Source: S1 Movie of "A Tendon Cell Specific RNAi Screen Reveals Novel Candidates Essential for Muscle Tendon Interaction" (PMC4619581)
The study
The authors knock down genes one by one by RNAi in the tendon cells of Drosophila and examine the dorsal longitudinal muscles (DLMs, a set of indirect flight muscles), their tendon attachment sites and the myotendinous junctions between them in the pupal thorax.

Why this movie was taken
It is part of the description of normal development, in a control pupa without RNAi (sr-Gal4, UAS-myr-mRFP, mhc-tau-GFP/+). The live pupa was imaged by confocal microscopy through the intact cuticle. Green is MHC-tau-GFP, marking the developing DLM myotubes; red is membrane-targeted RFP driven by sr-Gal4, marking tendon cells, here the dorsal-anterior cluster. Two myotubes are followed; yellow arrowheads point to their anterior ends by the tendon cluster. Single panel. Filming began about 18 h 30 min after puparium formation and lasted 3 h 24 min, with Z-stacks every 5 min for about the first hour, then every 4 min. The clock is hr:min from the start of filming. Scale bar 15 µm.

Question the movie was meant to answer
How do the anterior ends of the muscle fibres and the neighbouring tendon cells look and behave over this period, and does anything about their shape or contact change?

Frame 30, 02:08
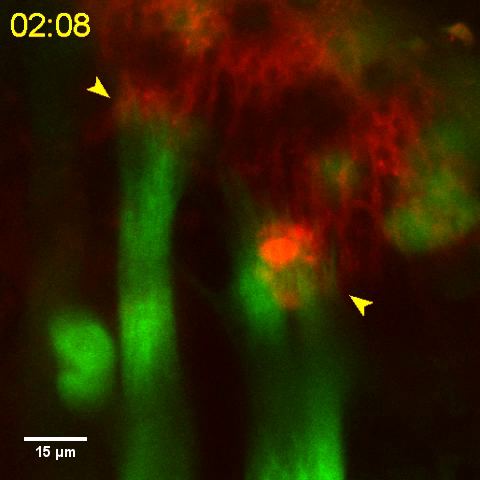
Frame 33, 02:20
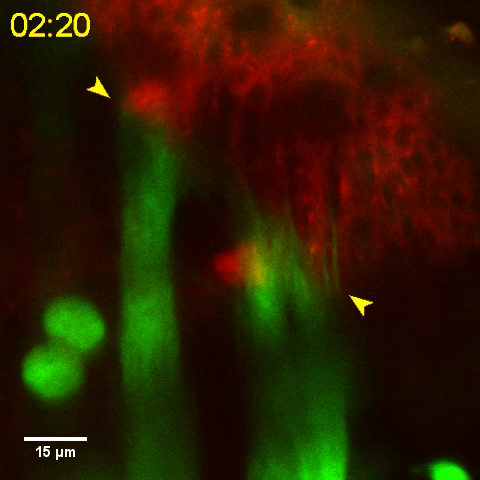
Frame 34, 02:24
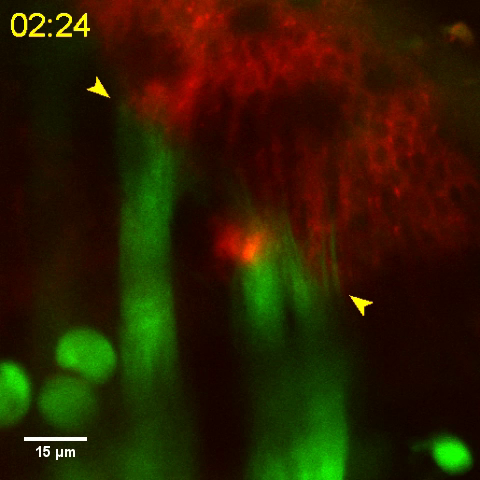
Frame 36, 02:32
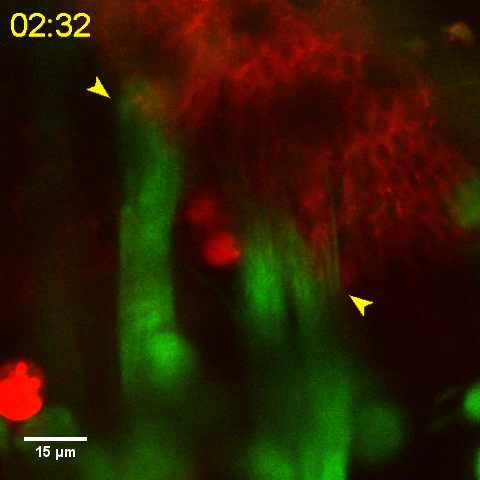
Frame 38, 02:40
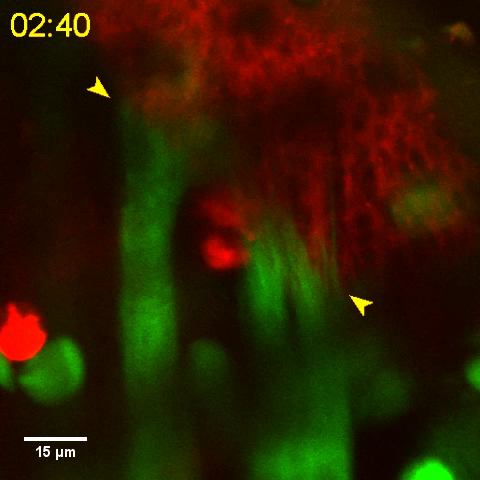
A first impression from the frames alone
MRFP-rich cells repeatedly visit and linger at one forming junction. From 01:56 to 03:24 at least one mRFP-rich body is beside or over this tip in most frames: a bright core at 02:00-02:16, a pair sitting between the myotubes at 02:32-02:56, and two bodies on the inner bundle at 03:12-03:24. An earlier visitor appears at 01:12. The notes treat them as passing traffic, but repeated dwell at one place could mean that phagocytes are attracted to the junction. They could be removing shed tendon membrane or adding matrix, since haemocytes are known to make basement-membrane proteins. A haemolymph eddy or a physical pocket between the fibres could also trap them.

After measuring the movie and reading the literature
One labelled wandering cell group lingers near junction
In one control fly pupa, red-labelled roaming bodies, probably blood cells carrying debris, sit near one forming muscle-tendon junction for much of the last 90 minutes, but only two of six tracked groups came there, one of them supplies most of the dwell, and the movie cannot tell attraction from ordinary crowding.

What cannot be tested comes first. The movie has no blood-cell label, no matrix marker and no haemocyte loss, and the paper offers no second control movie. Attraction, clearing and matrix delivery are therefore untested here.

What is seen is real. From 01:56 to the end, bright red bodies are nearly always on or beside the inner part of the second flight-muscle tip. Drift is about a micrometre and the one focus step comes an hour earlier.

Tracking narrows 'repeatedly'. Of six red groups, two came within 12 um of this tip, together 19 of 49 frames. C stayed for frames 12-17. E crawled in from the lower right, reached the tip at frame 27, moved as a pair into the gap between the myotubes, shifted to the tendon edge, and was back for frames 46-49. E's identity across three large steps and one brightness dip is inferred.

Is the tip special? The evidence is split. Against my ordinary reading, randomly placed tracks rarely spend as many frames at the two tips (P 0.004-0.010), and E has the longest dwell of the six. But without E the test is unremarkable (P 0.13-0.26), the other myotube's tip had two frames of red visit, and a hotspot this strong somewhere in the field is common by chance (P 0.14-0.85). Groups A and F paused off-tip. In the Tango1 RNAi movies, none of three shows preferred tip dwell: S2's last 15 frames have no free red body at the tip, in S3 red bodies also lie on shafts, and in S4 one stays 56 minutes about 40 um from the junction. Those animals are comparisons, not replicates.

The ordinary account fits. Pupal haemocytes fill the thorax and eat larval tissue; they carry its fragments, and confinement is proposed to settle them. Their modelled 1-3 um/min covers the medians here, 1.0-1.75. Green bodies use the same site. The likely same red body was bright before it arrived, which argues weakly against filling at this junction. Haemocyte identity and the larval origin of the label are inferences.

The paper's live control thorax shows such bodies widely scattered, without comment. Recruitment to embryonic tubules has precedent (abstract only); recruitment to this junction was not found in print. What is left as new is one count at one tip in one pupa, of low interest until many labelled tips are mapped.

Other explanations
Rivals overlap, so figures need not sum to 1.

1. Physical pocket between fibres and under the tendon sheet (about 45% as the cause of E's lingering; part of the ordinary reading). For: the pair sits in the dark gap, f36-42; in S4 a red body sits between two fibres below the tip. Against: one such gap in S1; no depth data.

2. Attraction of phagocytes to the forming junction (about 10%). For: two-tip test P=0.004-0.010; E has the longest dwell and returns at f46. Against: only 2 of 6 groups; P=0.13-0.26 without E; first myotube's tip 2 frames; not seen in 3 other movies (which are knockdowns).

3. Removing shed tendon membrane (about 5%). For: sr-Gal4 membrane is the label and the tendon is adjacent. Against: the likely same body is bright at f21-24 before arrival (peak 252-254), though its link to f25-28 is uncertain because brightness dips; no transfer seen.

4. Adding matrix at the junction (under 5% shown here). For: haemocytes make basement membrane. Against: no matrix marker.

5. Passive haemolymph eddy (about 10%). For: neighbours sometimes move together. Against: still bodies and a lasting pair; 4-min sampling cannot exclude it.

6. Tendon cells leaving or bulging from the cluster (under 5%). Against: E enters from lower right, outside the cluster.

7. Optical overlap: the body may be above or below the tip, not touching it. Open.

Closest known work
Nearest opened: PMC12393715 (passages). Pupal haemocytes carry larval muscle fragments (sarcolytes), which slow and settle; model speed 1-3 um/min set to their data; spatial confinement stabilises sarcolytes. Same: loaded carriers, speed, slowing. Differs: muscle fragments, not sr-driven mRFP; no flight-muscle junction in the passages read. What is left as new: only a count, 19 of 49 frames at one tip by two groups in one pupa.

PMC3863427 (opened): by 24 h APF haemocytes have colonised most of thorax and abdomen and are vacuolated from phagocytosis of larval tissue and ECM secretion; no junction.

PMC4855724 (opened): tau-GFP sarcolytes persist 3-4 days; fits the green bodies.

PMC5714436 (opened): migrating embryonic haemocytes deliver basement membrane; other tissue and stage.

PMC2941037 (abstract only): renal tubules attract haemocytes that deposit collagen IV; closest precedent for targeted recruitment.

PMC10560556 (opened): motile pupal blood cells; no tendon or flight-muscle site in the passages found.

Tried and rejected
Counting frames as independent visits: rejected, since most of f27-49 is one hand-linked group. Single-tip randomisation (P 0.001-0.004): post hoc. Split-E randomisation (P 0.011-0.21): anti-conservative, a sensitivity check. Two-tip randomisation (P 0.004-0.010 with E, 0.13-0.26 without): reported as evidence against my reading, limited by one group and by sites set after viewing. My earlier claim that E was simply bright before arrival was narrowed, since brightness dips at f25-27. Occupancy over the tendon sheet is underestimated because red background hides bodies. Automatic blobs in S2-S4 are contaminated by tissue movement, so only bodies confirmed by eye were used. Red registration at f49 failed. Bodies in Fig 3A' were not counted against distance.

